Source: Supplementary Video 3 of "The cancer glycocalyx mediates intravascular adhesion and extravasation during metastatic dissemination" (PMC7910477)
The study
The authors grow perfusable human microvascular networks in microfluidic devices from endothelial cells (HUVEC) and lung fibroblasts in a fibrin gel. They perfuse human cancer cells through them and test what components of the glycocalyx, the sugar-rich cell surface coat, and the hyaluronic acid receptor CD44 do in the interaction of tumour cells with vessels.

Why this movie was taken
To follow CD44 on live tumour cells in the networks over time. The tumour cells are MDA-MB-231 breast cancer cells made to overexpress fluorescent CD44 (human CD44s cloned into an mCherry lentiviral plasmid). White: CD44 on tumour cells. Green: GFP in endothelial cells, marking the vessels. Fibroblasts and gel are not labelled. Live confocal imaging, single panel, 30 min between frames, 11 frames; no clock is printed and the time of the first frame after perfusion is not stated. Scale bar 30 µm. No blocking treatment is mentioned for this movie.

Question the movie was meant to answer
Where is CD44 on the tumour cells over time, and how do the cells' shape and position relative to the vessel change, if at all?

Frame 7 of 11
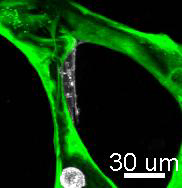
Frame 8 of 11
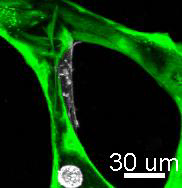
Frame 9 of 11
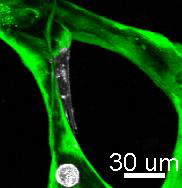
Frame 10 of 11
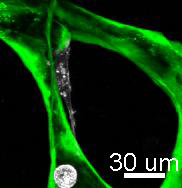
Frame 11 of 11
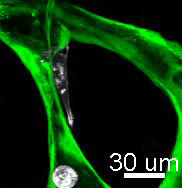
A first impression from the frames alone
CD44-positive hairs appear at the crossing site after apparent clearance, as the far end recoils. Seen: small CD44 puncta lie on the lumen side in frames 9-10, then in frame 11 several hair-like CD44 processes and a bright spot extend about 10 µm there, in the same interval in which the far tip pulls back about 20 µm. Inference: a residual connection through the wall may be re-growing (renewed probing or partial re-entry), or the cell may be spreading round the vessel at another depth. Loss of the far adhesion could free membrane and tension for protrusion at the other end, but the two events coincide only once, at the last frame. If real, extravasation would be reversible after the cell body has crossed.

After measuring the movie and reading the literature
Late CD44 fringe beside an escaped tumour cell
After one breast cancer cell had left a lab-grown blood vessel, a CD44-bearing fringe appeared in the last frame on the vessel side of a wall strand, but a flat picture cannot show whether it lies inside the vessel or is the cell spreading over its outside.

The test that would settle this, depth, cannot be run: the movie is flat. What follows concerns one cell and, for the fringe, one frame.

What is seen. A tumour cell leaves the vessel during frames 2-6 and lies along its outside. In frame 11 a CD44 fringe of 70 pixels (37.5 µm²) reaches about 8 µm across the GFP strand towards the vessel. It exceeds all 126 comparison windows and survives moving the strand by 4 pixels either way (34-137 pixels). In the same interval the far tip pulls back about 20 µm. Both halves of the first reader's frame 11 description are therefore real.

What does not hold. The frame 9 puncta depend on where the strand is drawn (0-60 pixels). The fringe is not centred on the last visible residual body: it is 13 µm higher, or 8 µm after the largest local drift estimate, although the two could then touch.

What went against my own reading. The fringe joins the cell at 4 of 6 thresholds but separates at the highest two, and the frame 10 spot is separate at all six. I therefore cannot say that outgrowth began before the recoil. The spot came first, but it may be another object. Whether recoil triggers the fringe is untested: it is one coincidence. The weak strand-hugging signal also drifts steadily upward through frames 5-11, as a sliding residual tail would.

Best inference, about even odds: the cell spreads its upper edge along the vessel's outer face. Its other processes come and go too. In Video 4, CD44 passes the vessel's opposite edge in 5 of 18 frames, and an escaped cell's process recoils 15 and 18 µm in two intervals. Recoil is thus ordinary, though the comparison is one movie with two cells. A residual tail is the main rival; re-entry is possible but has no positive evidence.

Source paper. Fig. 5A's 120 min panel matches frame 10 by eye and shows the spot unarrowed; frame 11 is omitted. The text describes one-way exit. Its times imply about 7-10 min per frame, against 30 in the description, so no rates are given here.

Literature. The nearest opened paper finds that 58% of protrusion-forming MDA-MB-231 cells retract them in vivo; another shows entry, exit and surface crawling in lumen-less HUVEC networks. What is left is one ambiguous fringe, useful mainly as a warning against reading projected position as lumen position.

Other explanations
1. Residual tail or membrane left in the wall, sliding upward or regrowing, about 25%. For: vessel-side centroid moves y 79, 75, 70, 68, 63, 63, 57 in frames 5-11; weak signal stays above null windows in every frame; detached spot in frame 10. Against: frames 7-9 are nearly empty 2-4 px from the strand; a passive remnant should not grow from 21 to 70 px.
2. Protrusion back into the lumen, about 12%. For: vessel side in projection; frame 11 is its first and last view, so nothing excludes it. Against: nothing places it inside.
3. Detached CD44-bearing debris or vesicle for the bright spot, about 10%. For: separate in frame 10 at 6 of 6 thresholds and in Fig. 5A. Against: does not explain the fringe.
4. Noise, compression or green bleed-through, about 3%. Against: null windows.
Separate question, whether recoil triggers the fringe: untested. One coincidence (1 of 1 interval). The spot precedes the recoil, but since it is detached it may be another object; the robust fringe and the recoil share the same interval. Order therefore neither supports nor excludes the trigger.

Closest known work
PMC6756237 (opened), the nearest: MDA-MB-231 cells arrested in chick CAM vessels breach endothelium with invadopodia-based protrusions, and 58.3 ± 7.8% of protrusion-forming cells retract them. Same: reversible trans-wall protrusions in this line. Differs: cell body still inside the vessel; no CD44.
PMC8331046 (opened): MB-231 cells crawl on HUVEC networks, penetrate, move inside, exit and continue on the surface. Same: repeated entry and exit, and surface crawling. Differs: networks have no lumen. Against my reading: its CD44 isoform 12 overexpressors did not adhere to networks or make filopodia.
PMC6863396 (opened): rear retraction controlled by membrane tension in 3D matrix; no endothelium.
PMC10569302 (abstract only): CD44s overexpression promotes lamellipodia in luminal breast cancer cells.
Left as new: only one late fringe in one cell, at unknown depth, in a perfusable vessel.

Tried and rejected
Withdrawn after the connectivity and strand-shift test: that outgrowth clearly starts in frame 9; that recoil 'cannot have started' the fringe; that the fringe is simply continuous with the cell. Noise rejected by null windows, though these overlap and lack a neighbouring tumour cell, so they do not control for the cell's own edge blur; the strand shift does. Fixed-threshold tip tracking failed in frames 10-11 because the cell broke into pieces; row profiles were used. Vessel-edge gaps in Video 4 are unreliable in early frames (for example -28 px in frame 2); only the steady run in frames 14-18 is used. Depth cannot be read from the colour overlay. Searches for re-entry after extravasation gave no direct match; checks gave no closer one.

